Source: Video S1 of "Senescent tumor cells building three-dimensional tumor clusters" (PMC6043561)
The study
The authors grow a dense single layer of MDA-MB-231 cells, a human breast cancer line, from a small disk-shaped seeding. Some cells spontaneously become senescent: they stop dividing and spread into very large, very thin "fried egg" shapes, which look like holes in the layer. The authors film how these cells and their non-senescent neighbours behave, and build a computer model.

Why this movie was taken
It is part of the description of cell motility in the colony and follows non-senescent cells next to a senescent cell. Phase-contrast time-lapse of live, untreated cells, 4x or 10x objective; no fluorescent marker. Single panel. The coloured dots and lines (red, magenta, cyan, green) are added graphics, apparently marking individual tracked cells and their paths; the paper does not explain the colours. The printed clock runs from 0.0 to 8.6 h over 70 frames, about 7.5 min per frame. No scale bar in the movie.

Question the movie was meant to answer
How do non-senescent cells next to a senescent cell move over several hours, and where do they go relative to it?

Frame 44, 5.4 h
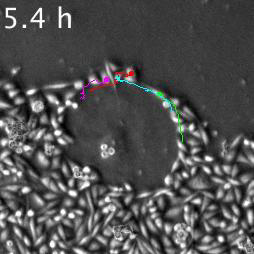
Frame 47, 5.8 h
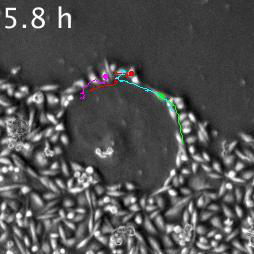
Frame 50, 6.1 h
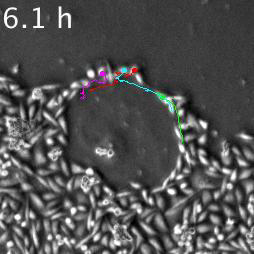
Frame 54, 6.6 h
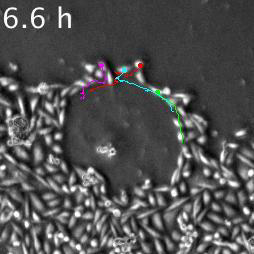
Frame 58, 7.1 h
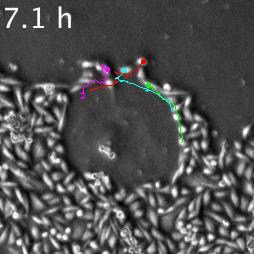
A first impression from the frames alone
Crowded rim cells turn from lying along the edge to standing across it. Until about 3 h the spindles at the free pole lie tangent to the margin, nose to tail. The leader turns crosswise first, and from about 5.4 h several spindles stand side by side pointing outward, making a brush that persists to the end. The notes treat this as a jam bulging outward. The orientation change may be a separate state: a narrow guiding track holds end-to-end cells until opposing streams compress it, and then cells pack by turning perpendicular. Such a switch would turn an edge-following file into an outward-facing colony front.

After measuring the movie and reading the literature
Rim-following cells lose edge alignment where files meet
At one spot on the edge of one giant senescent cell, where two files of creeping cancer cells meet, the cells stop lying along the edge, stand across it for about an hour, and then spread into a loosely ordered outward fan.

Limits first. There is one meeting point on one senescent cell, and no other movie contains a second. The cause cannot be tested here. My earlier statement that the first cell pivots within two frames of contact failed a recheck and is withdrawn.

What is seen. Cancer cells creep around the free edge of a senescent cell from both sides. At the pole where the files meet, the median angle between cells and the margin rises from 13 degrees early to 57 degrees in frames 42-48, about 3.7 cells per frame. A measure that needs no segmentation goes from +0.49 (tangent) to -0.30 (crosswise) and back to zero. About four spindles stand side by side for roughly an hour. Then most splay or turn, and about two stay crosswise. Cells touching the margin never go much beyond random orientation, so loss of edge alignment is well supported and an ordered crosswise state is not.

What starts it. The two leaders meet in frames 17-19 and stop, stacked across the margin. With overlay pixels removed, the untracked leader has no clear axis in frames 19-24 and is steadily crosswise only from frames 25-28, when more cells are arriving. Timing therefore fits collision and does not exclude crowding. A linking test found no clear abrupt swing in 314 cell-frames at risk.

Is it crowding? Density and angle correlate in three of four rim sectors, which favours crowding. But the right-hand rim more than doubles its cell count and stays mostly tangent, and neither the embedded rim nor Video S2 shows a clear relation at contact. Is the pole special? Only briefly: late in the movie the lower rim is 45-55% crosswise without files meeting at a bare pole. This favours ordinary disorder as the rim thickens.

I favour convergence of two files followed by spill-over into free space, at about even odds. General loss of alignment is the main rival.

The paper prints the fan in Fig 2d and does not describe it. Fig S1 shows a lone cell halted pointing at a senescent margin, so a radial posture needs no crowd. The nearest outside work that I opened covers stopping, rotation and walk-past after collisions on stripes. What is left as new is the setting and a single multi-cell fan: a modest case of familiar behaviour.

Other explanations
1. Ordinary loss of edge alignment as the rim becomes multilayered and spreads into free space, with no role for collision (about 30%). For: the late pole is near disorder; the lower rim (sectors at 60-90 deg) has 45-55% crosswise in frames 51-70 without files meeting at a bare pole; S2 rims have 14-32% crosswise. Against: the right free rim also becomes multilayered and stays mostly tangent.
2. Crowding-driven switch to an ordered crosswise state, the first reader's reading (about 15%). For: angle rises with density at pole, right and left (Spearman 0.30, 0.37, 0.27), and 50% exceed 60 deg in the densest pole class (n=8 cell-frames); the first steady crosswise cell appears as more cells arrive, so timing no longer excludes it. Against: right rim 7-8% above 60 deg at 4 or more neighbours; bottom rim rho 0.09; S2 contact rho 0.10 and 0.04; order is not sustained.
3. Alignment with a fold, fibre or tail on the senescent cell (about 5%). A bright inward streak is clear only in frames 52-68, after the turn; a dark patch exists by frames 12-16 but does not reach the margin.
4. Artefact of overlays or merged cells: likely for the frame-19 snap, under 5% for the loss of tangential order, which two methods and the eye show.

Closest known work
PMC6043561 (source, opened): edge-following and contact inhibition in the same movie and cell line; no crosswise turn. Nearest outside it, PMC5161303 (opened, passages): head-on collisions on narrow adhesive stripes end in reversal, sticking, walk-past or chaining, with pair rotation in walk-past and non-motile stuck pairs. Same: opposing cells on a narrow track stop and sit side by side. Differs: model and neural crest data, two cells, passive stripe. PMC8478414 (opened, passages): fibroblasts align radially at a pattern boundary over 48 h through contractile prestretch; no collision. PMC3773336 and PMC10695941 (abstracts only): collision assay and 1D collective model. Left as new: only that the track is a senescent cell's free edge and that a multi-cell fan follows, in one case.

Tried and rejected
Instant pivot on contact at frame 19: withdrawn, a merged two-cell blob. Abrupt swings as a general behaviour: none clear in 314 cell-frames at risk. Lasting ordered brush: order returns to about zero. Density alone: correlates in 3 of 4 sectors here, but fails the right-rim and S2 comparisons. Fold as guide: clear streak comes later. S2 margin fit fails after about frame 70, so late S2 values are unreliable. P values are not used as evidence, since the same cells are measured repeatedly.

